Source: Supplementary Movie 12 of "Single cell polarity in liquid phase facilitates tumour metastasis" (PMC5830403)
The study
The authors ask whether tumour cells that are detached and floating distribute ezrin (a protein linking the plasma membrane to actin) and other components unevenly, and whether this matters for attachment and metastasis. They use cell lines, patient samples and mice.

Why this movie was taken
It is part of the live imaging of cells landing on a surface. One human SkMel2 melanoma cell stably expressing ezrin-GFP was detached with EDTA, kept in suspension (about 1 h in the general protocol) and filmed while settling onto plastic. There is one panel: a side view rebuilt from 25 confocal sections, with the printed axes showing z pointing up. Only ezrin-GFP is shown, in false colour from black through red and yellow to white, apparently with brighter meaning more signal. Stacks were taken every 10 s; the printed clock, which fits min:s, runs from 00:00 to 26:30. No scale bar is given.

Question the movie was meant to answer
Where is ezrin in the cell as it meets the surface, and does its position relative to the surface change over time?

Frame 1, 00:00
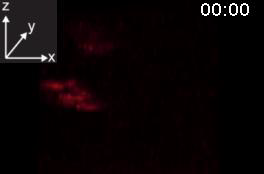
A melanoma cell that has lost its footing rounds up, and its shape then depends on the cortex, a thin actin-myosin shell under the plasma membrane. Ezrin ties the two together: in other work, its N-terminal domain binds PIP2 and membrane proteins, and phosphorylation near its C-terminus opens the molecule so it can grip actin. Closed ezrin stays in the cytosol, so ezrin-GFP shows where ezrin is but not directly how much is active. EDTA removes the divalent cations that integrins and cadherins need, releasing the cell; on landing, adhesion must be rebuilt and the cortex remodelled for spreading. The experiment asks whether ezrin is already concentrated on one side of this SkMel2 cell, and whether that side faces the plastic, faces away or shifts as contact forms.

At present the cell is probably still suspended and only partly within the imaged volume. Ezrin-GFP appears as weak, slanting patches at mid-height with a fainter patch above, and nothing distinguishable lies in the lower part of the volume, where the plastic presumably is. The slanting layers could be a real ezrin-rich region of cortex, or a cell drifting while the sections were collected, so I would not assign a pole yet. No attachment or spreading is evident.

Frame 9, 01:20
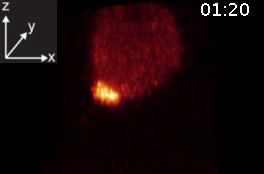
The melanoma cell arrives with ezrin already strongly polarised. Its large, rounded body came into the imaged volume within the last 10 s, carrying one compact, very bright ezrin-GFP cap at its lower edge, off to one side, while the rest of the cell is dim and finely speckled. A cap this dense probably did not assemble in those seconds; more likely it formed in suspension, with ezrin held locally by PIP2-rich membrane and cortical actin. Folded or microvillus-rich membrane there could also add to the brightness.

Dark space remains beneath the cell, so it has probably not touched the plastic, and contact is unlikely to have created this pole. The cap's downward tilt may be chance in a cell still free to roll. The top looks cut off by the volume, so a second pole is not excluded.

Other ezrin-positive bodies, including one with several bright spots at 00:40, passed through and vanished earlier, so the patches at 00:00 may not have been this cell and are no baseline for it.

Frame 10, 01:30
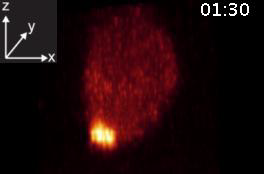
The melanoma cell is sinking with its polarity intact: in 10 s the whole body drops by about a third of its own height, and the ezrin-GFP cap travels with it, still compact and at the same lower side. Because the cap keeps its place on the cell during the fall, it is probably anchored to the cortex, with ezrin held between membrane and actin rather than diffusing freely. Gravity probably drives the descent, perhaps with some flow; nothing here requires active movement.

The cell has barely rolled in this view, so the ezrin pole still leads toward the plastic. A thin dark gap seems to remain below it, so contact is not established. The cap looks somewhat brighter, but motion during the stack or a shallower imaging depth could explain that without new recruitment.

More of the upper end is now in view and it is dim, which makes the second pole I left open less likely, although signal lost with depth could hide a weak one.

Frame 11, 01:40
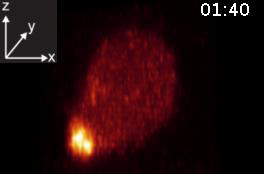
The melanoma cell is still settling, but more slowly at its lower end, and its ezrin pole is swinging outward. The ezrin-GFP cap sinks only slightly while moving sideways by roughly its own width, and the opposite flank barely shifts. This probably means the cell is rolling or turning, carrying a cap fixed to its cortex, rather than ezrin migrating through the membrane. The slowing could mean the cap's side is nearing or touching the plastic, but adhesion is not shown.

The cap now sits on a tapered corner, making the cell pear-shaped. A membrane protrusion rich in ezrin and actin may have turned into profile, or the cortex there may be deforming. The body also looks shorter, but falling during the stack could have stretched it before.

The whole upper end is now visible and dim, strengthening the case for a single pole. That pole remains low, but faces more sideways than before.

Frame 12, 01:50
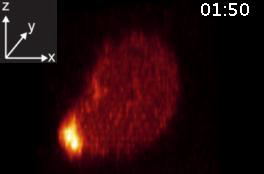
The melanoma cell appears to be tipping onto its underside after landing on the side that carries its ezrin pole. The ezrin-GFP cap had already reached its lowest level at 01:40; now it moves outward by about half its width without sinking, while the underside next to it drops to the same level and becomes nearly flat. A faint ezrin patch on the same flank hardly moves and stays at about the same distance from the cap. Together these fit a roll of roughly 10 degrees better than ezrin sliding through the membrane, although some cortical deformation at the tapered corner remains possible.

The order suggests that the pole, or the cortex beside it, met the plastic first and the rest of the base followed. A pole rich in membrane and glycoproteins is thought to be a sticky end that favours early, unspecific attachment (PMC6744547), but weight alone could produce this landing, and integrin adhesion or active spreading is not shown.

The cap remains compact and similarly bright, so there is no clear sign of ezrin dispersing or being recruited to the new underside. The pole is still low, but lies beside the probable contact area rather than centred beneath the cell.

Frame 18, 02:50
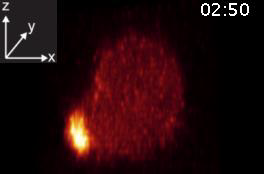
The melanoma cell has almost stopped rolling and now rests and rocks in place, with its ezrin pole kept low on one flank. Over this minute the ezrin-GFP cap creeps sideways by only about a third to a half of its width, while the cell's height hardly changes. That is far slower than the turning seen before, as expected if the plastic is now supporting the cell.

The underside away from the cap fills out and ends broader and more level, but around 02:40 it tilted up again as the cap dipped. Such reversible rocking suggests loose or local contact. A soft cortex sagging under the cell's weight could broaden the base without integrin-driven spreading.

The cap stays compact, with brightness that fluctuates but shows no clear trend, and no ezrin band forms along the base. If this is contact, a minute or so of it has neither dispersed the pole nor visibly recruited ezrin to the underside, which fits continued cortical anchoring.

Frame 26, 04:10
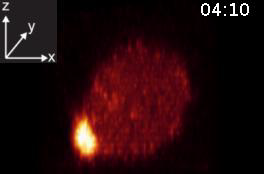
The melanoma cell drifts sideways and settles a little lower, taking its ezrin pole with it and rolling only slightly. The ezrin-GFP cap moves inward by about a third of its width, but the body shifts the same way by more than half as much, so much of this is whole-cell drift. After 03:30 the remainder fits a small roll of about 6 degrees toward the pole, with the cap carried by the cortex and a fainter ezrin patch on the same flank sinking. The far side of the base tilts up around 03:40 to 04:00, then comes down again and ends no narrower than at 02:50, so the broader base persists, although a sagging cell could produce it as readily as adhesion.

The top sinks by roughly a twentieth of the cell's height, and the notch above the cap has largely filled, leaving a smoother flank. Cortical relaxation, or a turn in depth, could do this. Lateral drift of the whole cell argues against firm adhesion.

The cap keeps its length and brightness. No clear ezrin band forms along the base, so the polarity persists while its orientation shifts slightly toward the plastic.

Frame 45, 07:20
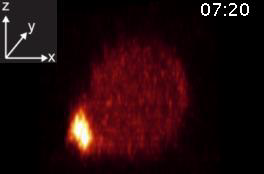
The melanoma cell is still only loosely settled: it has rocked again, and its ezrin pole now rides slightly higher and further out on the flank. Until about 05:40 the ezrin-GFP cap barely moves, while the far flank first drifts away from it, until about 04:50, and then returns. The cap afterwards shifts outward by roughly a third of its width and rises by about a fifth of its length. Part of this is whole-cell drift, but the rest fits a slow roll of about 10 degrees away from the pole, reversing the earlier tip.

The notch above the cap has reopened, so its filling before 04:10 was probably a change of view or reversible deformation, not lasting cortical relaxation. The cap's freedom to lift also speaks against a firm adhesion there.

The far side of the base shows no net advance, the cell stays tall and round, and no ezrin band forms beneath it, so there is no sign of spreading. The cap remains compact with only fluctuating brightness. Several minutes of probable contact have therefore not dispersed the pole, consistent with continued cortical anchoring.

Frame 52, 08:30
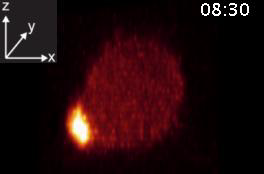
The melanoma cell is holding its polarity and orientation: the ezrin pole stays on the same low flank, with little further rolling. The body and the ezrin-GFP cap rise together by a small amount and edge sideways. Because base, cap and top move nearly in step, focus drift is a likelier cause than the cell lifting off, though a loosely held cell could also shift. The underside stays narrow and the cell tall, so there is still no sign of active spreading.

The cap's bright core has become fuller, mainly from about 07:40, and remains so at 08:30, while the body looks slightly dimmer and less speckled. More ezrin may be held at the pole, or its membrane and cortex may have compacted. A turn in depth or a changed focal position could also concentrate the signal, and the brightest pixels are near saturation, so I would not call it recruitment. It does argue against the pole dissolving, and there is still no ezrin band along the base.

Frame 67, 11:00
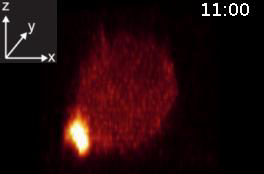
The melanoma cell is leaning toward its ezrin pole again, so the pole sits lower and closer under the flank. The ezrin-GFP cap drops by about a quarter of its length, mostly before 09:20. Then, mainly until about 10:10, the body shifts toward the cap's side while the cap stays put laterally, and the far side of the base lifts into a slope. A body rolling over a cap fixed near the contact area would produce this. Adhesion there could steady the cap, but earlier reversals make passive rocking just as plausible. Because the top does not sink with the cap, focus drift alone cannot explain the change.

The body looks taller and more tilted, so active spreading remains undetected. A thin spike on the upper flank, seen at 09:20 and 11:00, could be a filopodium or membrane fold. The cap's core narrowed briefly and refilled, weakening the case for steady recruitment noted at 08:30. Faint signal beside the cap along the base may be blur, so the pole still appears to persist without redistributing.

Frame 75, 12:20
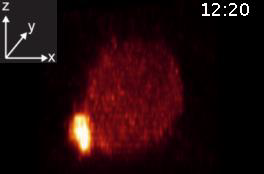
The melanoma cell is tipping back away from its ezrin pole and sitting more upright, while the pole stays low beside the base. The body shifts gradually away from the cap's side, mainly after 11:30. Its top sinks slightly, the far side of the base fills out and the notch above the ezrin-GFP cap reopens. The cap itself moves only a little, as it did during the previous lean. That fits repeated pivoting near the cap, but a rounded cell rocking on plastic also moves least next to its contact point, so adhesion is not required. The shorter, fuller outline again looks like a reversed tilt rather than spreading.

The thin spike on the upper flank recurs and shifts with the body, so it is probably a real protrusion or membrane fold. Faint ezrin beside the cap along the base also recurs as a small patch, making blur alone less likely than I suggested, but it does not grow steadily. The cap looks blunter only at the end, with no sustained loss of ezrin from the pole.

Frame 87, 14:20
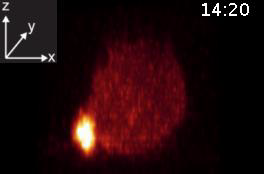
The melanoma cell has become steadier, and it keeps its ezrin pole low at the edge of the base. The ezrin-GFP cap creeps sideways by only about a fifth of its width over two minutes, and the nearby flank shifts by a similar amount, so most of this is probably slow drift of the whole cell rather than ezrin moving through the membrane. Rocking has dampened, as early adhesion might produce, but a round cell simply coming to rest would do the same.

A very faint ezrin-positive patch appears near the plastic just outside the cap by about 13:50 and remains at 14:20. The cell could be putting out a thin lobe of membrane there, although a neighbouring fragment or scattered light from the cap is possible.

From 12:40 the cap becomes slightly shorter and broader, with a tapered top. Its membrane and cortex may be compacting, or the cell may have turned in depth; the bright core persists, so dispersal is unlikely. Faint ezrin along the base beside the cap remains far weaker than the pole. The cell stays tall, with no clear spreading.

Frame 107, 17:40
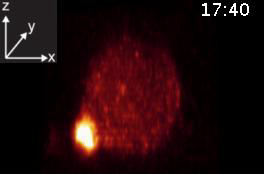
The melanoma cell settles back toward its ezrin pole, while the pole itself stays almost fixed beside the base. The far flank edges toward the cap's side, and mainly after 16:00 the notch above the ezrin-GFP cap fills into a smooth slope. A faint mid-body patch, probably the same one throughout, shifts that way by 16:30 and then holds. Unlike the lean before 11:00, the far side of the base stays fairly level, so simple tipping explains less of this change. The cortex may be relaxing around a steadier contact, although a turn in depth could also hide the notch, which has reopened before.

The faint patch outside the cap persists near the plastic, brightens a little and is separated from the cap by a darker gap, so scattered light from the cap explains it less well. It could be a thin lobe of this cell or a separate fragment.

The cap becomes slightly broader, and from 17:10 its lower end points inward toward the base. Local flattening against the plastic or a changed view could cause this, and saturation hides any gain of ezrin. Faint ezrin beneath the body still fluctuates without growing. The pole therefore persists at the contact edge, without clear spreading.

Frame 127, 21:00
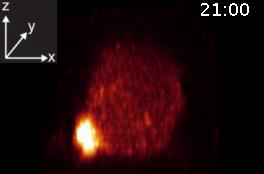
The melanoma cell has nearly stopped rolling, and its ezrin pole stays at the edge of the base while the far side of the base begins to advance. From about 20:20 that far edge moves outward by roughly a twentieth of the cell's width and the underside there fills downward. This could be the start of spreading, but a slight tilt or sagging cortex could look similar after so short a time.

A small ezrin-GFP spot, distinct from the earlier mid-body patch, appears low on the far side at 17:50 and remains, dimmer, at 21:00. It keeps almost the same distance from the cap, with both nearly still, so the cell is probably held more steadily. Early adhesion could do this, but so could passive rest. The spot may be a membrane fold, microvillus cluster or vesicle; nothing suggests a second pole.

The cap's lower end again extends inward along the base, most clearly at 21:00, but it was a simple oval at 19:20, so steady recruitment is not shown. The faint patch outside the cap stays near the plastic. The cell remains tall, without a continuous bright ezrin band beneath it, so its asymmetry outlasts many minutes of probable contact.

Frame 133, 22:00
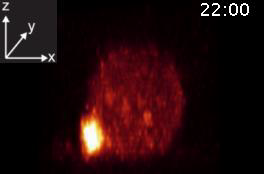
The melanoma cell is drawing its ezrin pole slightly inward beneath the flank without breaking it up. The ezrin-GFP cap moves inward by about a quarter of its width, mainly after 21:20, and a faint patch above it shifts by a similar amount. The far-side spot stays put, so the cap and spot are no longer at a fixed distance. The upper flank barely follows, leaving that side steeper, while the far edge of the base keeps moving outward. The lower part of the cell is therefore shifting more than the upper part, which a whole-cell slide would not do; a slight turn in depth, local cortical tightening or early spreading on the far side could.

The cap's inward extension has gone and it is a compact oval again, so it was not the start of ezrin spreading along the base. The far-side spot broadens from 21:40, and other patches in the body look coarser. Membrane folds or vesicles could be clustering, but a changed viewing depth is equally possible.

The far edge has now advanced by roughly a tenth of the cell's width since 20:20, which makes spreading more plausible. The cell stays tall, and no bright basal ezrin band forms.

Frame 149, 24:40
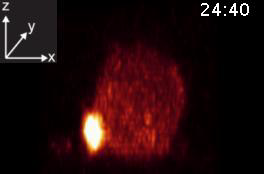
The melanoma cell is turning its ezrin pole upward and drawing in the flank above it, while the far side of its base keeps edging outward. The ezrin-GFP cap dips slightly until 22:50, then rises by about a fifth of its length while the body does not rise. The flank above the cap retreats by roughly a quarter of the cap's width, gradually from about 23:20, but the far flank and far-side spot barely shift. The body therefore narrows above the cap, which now stands out like a knob. A simple slide would not explain this; a roll of several degrees away from the pole with local cortical contraction could, as could a turn in depth.

The far edge of the base moves only slightly further, but by 24:40 a faint lobe lies just beyond it. Together with the patch outside the cap, this could be thin membrane starting to spread at the plastic, though neither is shown to be adherent.

The cap's core is fuller and smoother from about 23:40. Compaction or a changed view could cause this, and saturation prevents calling it recruitment. The lower half of the body brightens modestly and the upper half does not, but ezrin along the base stays far weaker than the cap, so the single pole persists. The coarse body patches mostly break up, which weakens my idea of lasting clustering at 22:00.

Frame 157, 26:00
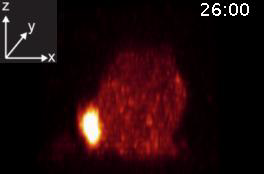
The melanoma cell continues to turn its ezrin pole away from the plastic, without dispersing it, as the far side of its base flares outward. The ezrin-GFP cap edges outward after 25:30, then rises by about a tenth of its length, mostly in the last 10 s. The upper flank slopes further away from the cap, with the top lower on that side, while a faint mid-body patch barely moves. A roll of roughly 8 degrees away from the pole explains much of this; cortical relaxation could add to the sloping, but focus drift alone would not move cap and top in opposite directions.

By about 25:20 the far side of the base carries a distinct foot beneath a narrower waist, with faint signal beyond it, and this persists at 26:00. Rolling a rounded cell would not make such a concave outline, so thin membrane is probably beginning to spread there or a small bleb is resting on the plastic. The faint patch outside the cap is also still present.

Ezrin shows no bright basal band, so more than 20 minutes of probable contact has left the single pole compact, beside the base rather than beneath it.

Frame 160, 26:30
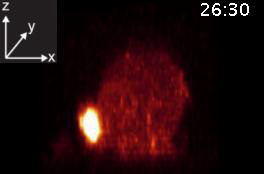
The melanoma cell rolls slightly further from its ezrin pole, carrying the pole intact to the end of the recording. A faint ezrin-GFP patch on the far flank sinks by roughly a quarter of the cap's length, while the cap's lower end rises a little and a mid-body patch stays almost still. Opposite movements on the two flanks around a quiet centre support a slow roll with ezrin held in the cortex.

The foot on the far side of the base persists without clear further growth over these 30 s. It therefore remains a candidate for early spreading, although a bleb or membrane fold is possible and adhesion itself is not shown. A small basal streak there also persists, but it is far weaker than the pole and is not a second one.

Across the movie, the pole was present before probable contact and stayed compact for about 25 minutes. It swung back and forth by about 10 degrees while the cell rocked, then from about 23:00 turned upward by roughly 15 degrees without swinging back, while the base flared on the opposite side. Anchoring to membrane and cortical actin probably explains the pole's stability, though ezrin-GFP alone cannot show it.

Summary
Ezrin links the plasma membrane to cortical actin, so it can mark a specialised cortical region even in a rounded, detached cell. This melanoma cell came into view by 01:20 with one dense ezrin-GFP cap at its lower side and an otherwise dim body, so its polarity predated probable contact. It sank by about a third of its height by 01:30; the pole's side stopped first, at 01:40, and the rest of the base came down by about 01:50, suggesting a pole-first landing on the plastic. The cell then drifted and rocked for many minutes, and the cap moved mostly with it, as expected if ezrin is anchored in the cortex. Rocking lessened from about 14:20. From about 20:20 the far side of the base advanced, and it carried a distinct foot by 25:20. From about 23:00 the cap turned upward and the flank above it drew back. At 26:30 the pole was still compact, with no bright basal ezrin band. The cell lost only about a tenth of its height, so spreading was at most beginning and firm adhesion was not shown.

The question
Ezrin's location is clear: one pole, facing down and to one side as the cell arrives (01:20–01:30), then low beside the base from 01:50. Its position relative to the surface does change. In this view the pole lies about 43° from straight down at 01:40 and swings between about 50° and 60° while the cell rocks. It then turns steadily from about 52° at 23:00 to 69° at 26:30, when its lower end is about a third of its length above the base. Ezrin neither disperses nor visibly relocates to the underside. The authors describe this movie as attachment with the pole, and the pole-first landing agrees. Their group proposes that membrane and glycoproteins gathered at such a pole make a sticky end for early attachment (PMC6744547). In another cell from the study, filmed from an already broader contact, the pole moves from one flank to the top within about 20 minutes as the base spreads; the late turn here could be the start of this. The plastic and adhesions are unlabelled, so exact contact remains unknown, and one cell cannot show a preferred orientation. The patches at 00:00 are no baseline.

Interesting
First, the pole's late upward turn coincides with the foot on the opposite side of the base. Spreading there could pull the cortex round and lift the pole, or the cell could simply roll; confidence is moderate for the turn and low for its cause. Longer three-dimensional recordings with a membrane dye and paxillin in TIRF would test this.

Second, the flank beside the cap retreats around 23:20–24:40 while the far flank barely moves, leaving a knob-like pole. Local cortical contraction could do this; confidence is low to moderate, since a turn in depth could look similar. Labelled actin and myosin II, three-dimensional tracking and blebbistatin would test it.

Third, the cap's bright core is fuller at 11:00, 21:00 and 26:30 than at 01:50, while most of the body stays dim. The pole may recruit ezrin or compact after landing; confidence is low because the core saturates and viewing depth may change. Unsaturated volumes with a membrane reference, plus FRAP, could separate these. A very faint patch just outside the cap, near the plastic from about 13:50, could be a thin lobe of this cell or a separate fragment; a membrane dye would tell.

